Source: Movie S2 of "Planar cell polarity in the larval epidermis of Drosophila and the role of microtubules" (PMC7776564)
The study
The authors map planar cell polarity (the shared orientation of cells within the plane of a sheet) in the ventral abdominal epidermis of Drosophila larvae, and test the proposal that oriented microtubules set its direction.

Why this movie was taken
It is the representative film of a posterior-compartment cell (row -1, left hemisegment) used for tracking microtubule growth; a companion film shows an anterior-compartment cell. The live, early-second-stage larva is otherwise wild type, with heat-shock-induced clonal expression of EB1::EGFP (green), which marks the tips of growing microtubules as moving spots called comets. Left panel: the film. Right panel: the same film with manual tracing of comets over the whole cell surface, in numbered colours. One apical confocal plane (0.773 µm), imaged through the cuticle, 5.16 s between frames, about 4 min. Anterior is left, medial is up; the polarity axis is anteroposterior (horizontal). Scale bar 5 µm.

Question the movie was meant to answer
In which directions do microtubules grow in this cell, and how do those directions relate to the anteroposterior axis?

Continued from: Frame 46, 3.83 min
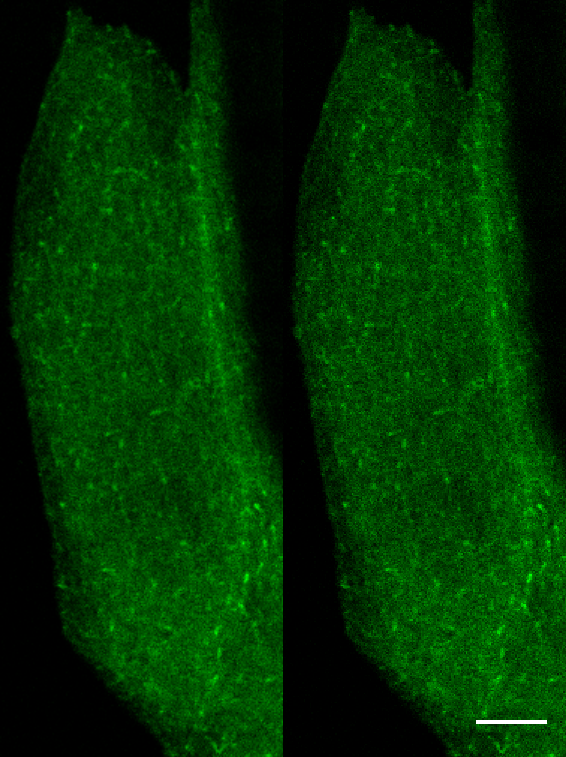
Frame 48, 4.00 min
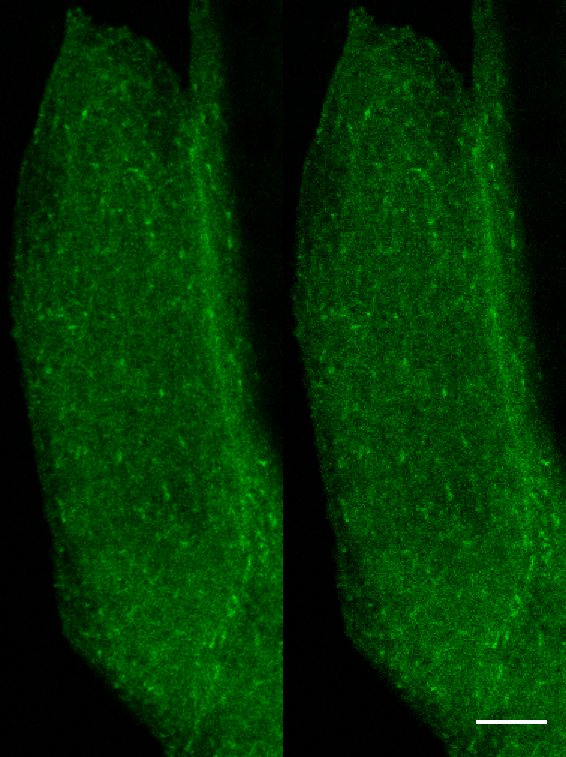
The cell is still growing microtubules at the end of the film. EB1 comets remain dispersed over the apical surface, and most of the elongated ones lie near the mediolateral axis. With no traced tips, their orientation gives each filament's axis but not its heading.

The longer near-axial streaks by the posterior side vanish within one 5 s step, when a tip at 0.1 µm/s would move only about 0.5 µm. They probably left the focal plane or lost their EB1. The curved streak near the medial end fades, then a similar one appears slightly posterior to it; I can't tell whether it is the same filament. So those streaks do not signal a late shift toward the polarity axis. Posterolateral comets also dim again, which fits a brief focus change.

Comets lie on both sides of the bright posterior band and line up along its lateral continuation. This favours a boundary with a second expressing cell, though overlap remains possible. The array ends as it began: dispersed and mainly mediolateral.

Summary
The epidermal cell keeps a dispersed apical microtubule array whose filaments turn over constantly while its layout persists. EB1::EGFP binds freshly added tubulin, so each comet marks a growing plus end. At 0.00 min tips are scattered over the whole surface, with no single organising centre. By 0.26 min their displacements show mainly mediolateral growth, along the cell's long axis, with neighbouring filaments often antiparallel. Typical growth is about 0.09 µm/s and most tips are followed for only about 20 s; tip 36 runs roughly 9 µm laterally and is last seen near 1.45 min. More than half the traced tips are lost in some 20 s intervals, and about 60% between 1.79 and 2.30 min, yet the layout holds. Tips end both inside the cell and at its margins, by catastrophe or by leaving the thin focal plane. From 2.64 min numbered tips dwindle because tracing winds down; untraced comets persist to 4.00 min. Stepwise brightening near 1.7, 2.7 and 3.3 min is an imaging change, not more EB1. The polarity proteins are not labelled, so their transport is not seen.

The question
The movie answers partly. In this cell microtubules grow mainly mediolaterally, across the anteroposterior axis, in both directions; the tracks at 1.28 and 1.79 min show this best. Of 199 traced comets, about 70% head within 45° of the mediolateral axis (about 83 laterally, 56 medially). The lateral excess comes mostly from early tips, about two to one among those first traced by 0.60 min; those first traced after about 1.4 min are balanced. Near-axial growth goes both ways: about 32 comets head mainly posteriorly and 28 anteriorly. At 1.79 min 102 and 103 have grown anteriorly while 163 and 169 grow posteriorly. There is thus no obvious one-way anteroposterior track. A weak bias, or its absence, needs angle counts over many cells, and whether microtubules set polarity needs perturbation.

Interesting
1. The main growth axis matches this cell's long axis, so cell shape may align microtubules, independently of polarity cues. In embryonic Drosophila epidermis apical microtubules do follow cell shape (PMC5093320). Alignment here is fairly sure; the cause is a guess, since 87 bent toward the long axis but 199 swung back. In the companion anterior-compartment cell, headings are spread more widely. Test: compare comet angles with elongation in many cells, including reshaped and polarity-mutant ones.

2. Tips 28, 67 and 181 disappeared at the anterior margin, while 71 and 182 ran along it before being lost, and 150 and 175 ran along the posterior band. Steep contact might trigger catastrophe and shallow contact permit guidance, as reported at embryonic epidermal cell borders (PMC5093320). Confidence here is low: few cases, and loss of focus looks identical. Test: fast z-stacks with a membrane marker and a lattice label, scoring fate against contact angle.

3. Tips 100 and 185 nearly stalled, then resumed, 100 only briefly, while 155 and 198 vanished without slowing. Pausing and termination may be separate processes. Confidence is moderate for the pauses, low for mechanism. Test: faster volumetric imaging, then depletion of rescue or catastrophe factors such as CLASP or kinesin-13.

